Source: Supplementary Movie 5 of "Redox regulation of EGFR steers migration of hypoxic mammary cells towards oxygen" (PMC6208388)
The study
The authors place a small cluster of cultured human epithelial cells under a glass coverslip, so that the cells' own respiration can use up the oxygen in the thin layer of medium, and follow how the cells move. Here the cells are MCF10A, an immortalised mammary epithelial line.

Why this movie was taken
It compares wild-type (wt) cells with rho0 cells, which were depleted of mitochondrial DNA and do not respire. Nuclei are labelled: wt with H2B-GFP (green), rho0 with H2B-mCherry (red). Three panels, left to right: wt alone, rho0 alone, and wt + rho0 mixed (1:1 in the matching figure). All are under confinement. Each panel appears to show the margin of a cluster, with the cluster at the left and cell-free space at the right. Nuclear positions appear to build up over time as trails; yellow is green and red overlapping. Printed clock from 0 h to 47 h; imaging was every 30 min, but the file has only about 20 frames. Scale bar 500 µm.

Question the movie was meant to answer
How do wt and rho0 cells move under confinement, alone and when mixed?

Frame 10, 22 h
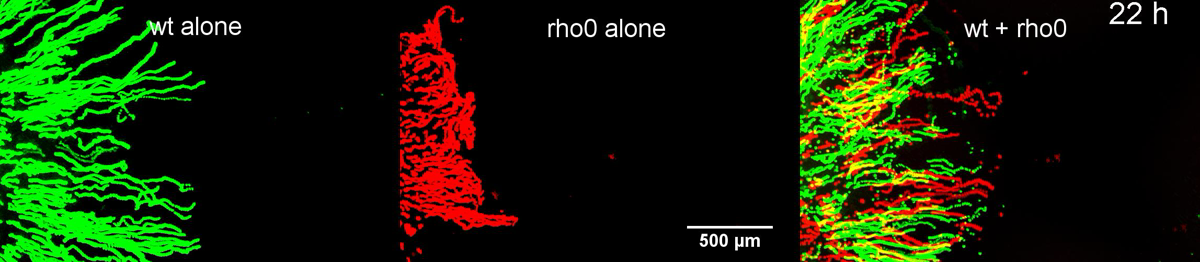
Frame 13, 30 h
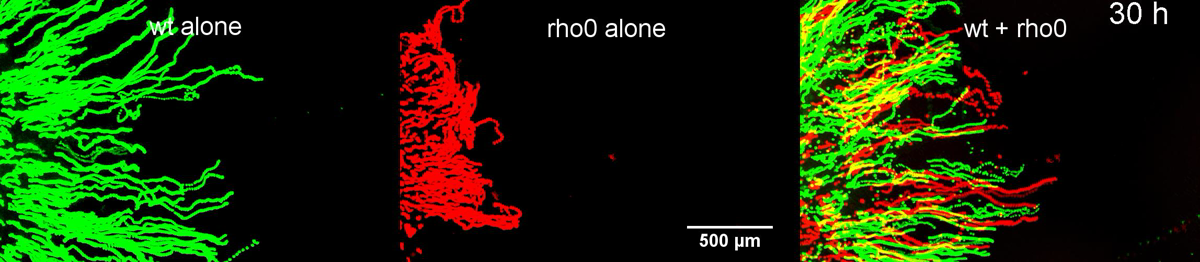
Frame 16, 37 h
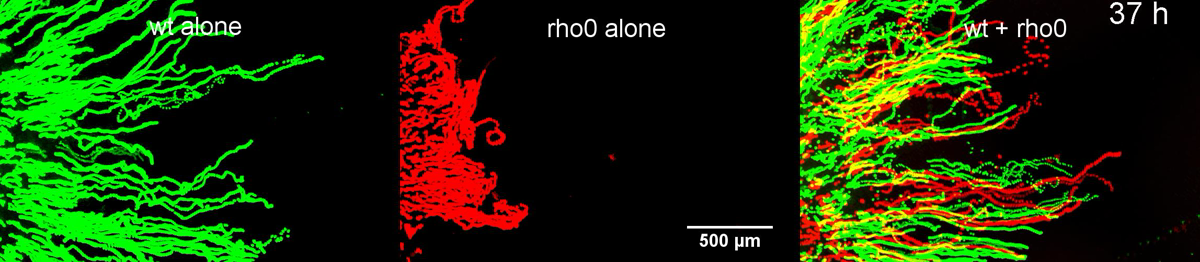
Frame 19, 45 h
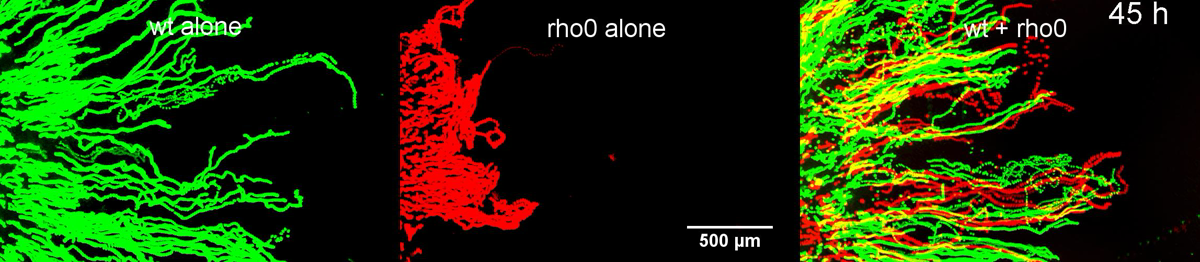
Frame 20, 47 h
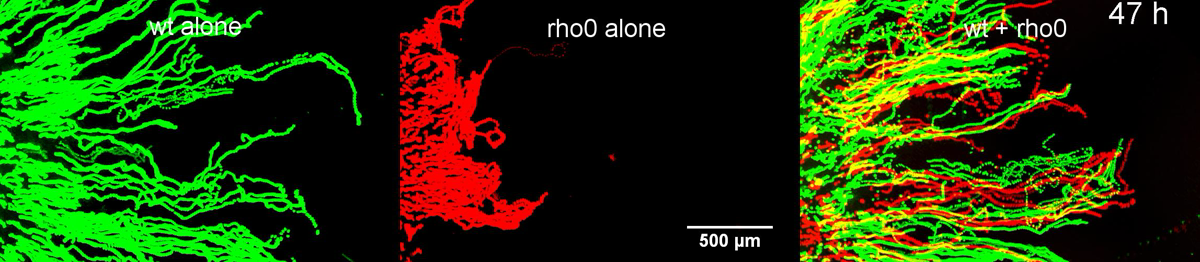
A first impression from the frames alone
Both spreading fronts speed up, then lose outward gain at a similar time and distance. Frames: from the noted gains, the foremost wild-type front averages about 30 µm/h to 15 h, under 40 µm/h to 30 h and over 50 µm/h to 37 h. At about 40-42 h it turns along the margin. The mixed front also stops gaining around 40 h, at about 1.4-1.5 mm, and leaders of both types sweep along the margin by 47 h. Inference: two separate populations stalling together suggests a position-dependent limit, such as approach to the coverslip edge, oxygen too high to guide, or pioneers too sparse to maintain a gradient. The notes describe the turns, but not the prior acceleration or the match between panels. The foremost cell is an extreme value, so the acceleration may come from a few cells.

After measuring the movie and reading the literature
One lead cell turns; no shared stall
The apparent speed-up and stall of spreading human breast cells rests on the few furthest cells: one leader clearly turned sideways without slowing, while 16 of 17 late trails near the fronts still headed mainly outward and the front in two other films kept its speed.

Two tests came out against a general reading, so they come first. Of 17 trails near the fronts that could be followed from 37.5 to 47.5 h, only one headed more than 45 degrees away from outward; in the ten hours before it was two of 21. And in two of two measurable other movies the front did not stall.

The first reader saw the furthest cells of wild type alone and of wild type with rho0 speed up, then stop gaining at about 40 h and 1.4-1.5 mm. For the single furthest point the late drop holds: 47 to 22 µm/h in wild type, 47 to 19 and 47 to 11 for green and red in the mixture. A steady prior rise holds in two of the three.

The front as a whole behaves otherwise. Over 22 row bands the wild-type front goes 27, 27, 31, 38 µm/h and the mixture 28, 29, 30, 22, all with overlapping intervals, while the same measure reports rho0 alone at 3-7 µm/h. A mild late slowing in the mixture is not excluded. The leading row band changes repeatedly, which suggests that the furthest point is handed from cell to cell; the cells themselves were not identified.

One wild-type leader does something clear. From 37.5 to 47.5 h it keeps a path speed of 40-57 µm/h while its outward part falls from 42 to 5. It changes heading without stopping. One green trail in the mixture may do likewise, but it crosses others; one red leader is still going outward at 51 µm/h at the end.

A fixed limit of distance or time predicts stalls elsewhere. In the whole-cluster movie the median front holds 65-69 µm/h after 15 h, out to about 4.3 mm radius; frames frozen as a control give zero. Movie 7's wild-type panel holds 41-45 µm/h for 48 h. Coverslips are 14 mm wide. Movie 3 could not be measured.

Best account: a roughly steady front judged by its most extreme cells, in trails that accumulate and so turn any bend into a plateau. Against it stand the late drop in all three furthest-point traces and the mixed dip. Why the one leader turned is untested: no oxygen, ROS or local density was available, and chance wandering is the simplest choice.

The paper gives means of directionality and speed, not front speed over time. Supplementary Fig. 6 could be read only by legend. The nearest opened work describes constant-speed fronts in Dictyostelium. Nothing new remains beyond one anecdote.

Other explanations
1. Coverslip edge or fixed-distance limit (about 5%). Coverslip radius 7 mm; the Movie 2 median front passes about 4.3 mm radius from a start of about 1.4 mm without slowing. Movie 5's coverslip edge is out of view, so an off-centre cluster is not excluded.
2. Time-dependent loss of cue or motility near 40 h (about 5%). Movies 2 and 7 keep speed; the turning wt leader keeps its path speed.
3. A mild late slowing specific to the mixture (about 10%). Mean falls 30 to 22 µm/h, intervals overlap; needs replicate wells, which the files do not contain.
4. Steering into cell-free notches. The wt leader bends into an empty wedge and some mixed trails lean into a gap, but no chance comparison was possible with 1 of 17 strong turns. As cause of the turn, about 20%.
5. Random wandering of a single cell as cause of the turn, about 40%: earlier windows hold as many sideways trails (2 of 21).
6. Display effect: accumulated trails can never retreat, so a sideways or inward bend reads as a plateau. Certain to contribute.

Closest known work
Nearest: PMC8378850 (opened by passages): Dictyostelium under a coverslip; ring at constant speed, outward bias only in the ring and a few tens of microns around it. Same: steady front. Differs: amoebae, no account of a late leader turn. 
PMC9667613 (opened by passages): same group, MCF10A; gradient moves outward with the cells; mean aerotactic speed and directionality only.
PMC4794234 (opened by passages): in self-generated gradients receptors of front cells saturate and they drop back.
PMC7066204 (abstract opening only).
Left as new: only one clearly turning leader, with no cause shown; that is an anecdote and not a finding.

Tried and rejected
My own earlier claim that leaders of both types turn: narrowed after counting (1 of 17). Automatic backtracing: several seeds gave zero steps or broke off and were dropped. Correlation of late advance with position (-0.71 wt, -0.67 mixture): in the direction a position limit predicts, but set aside because rear bands fill from neighbouring trails and extremes regress. Movie 3 front: failed on debris. Window maxima in Movie 2: 8 of 12 spoiled by jumps. rho0 maximum of 1227 µm in a check was scale bar or debris, removed in a check. No duplicate frames.

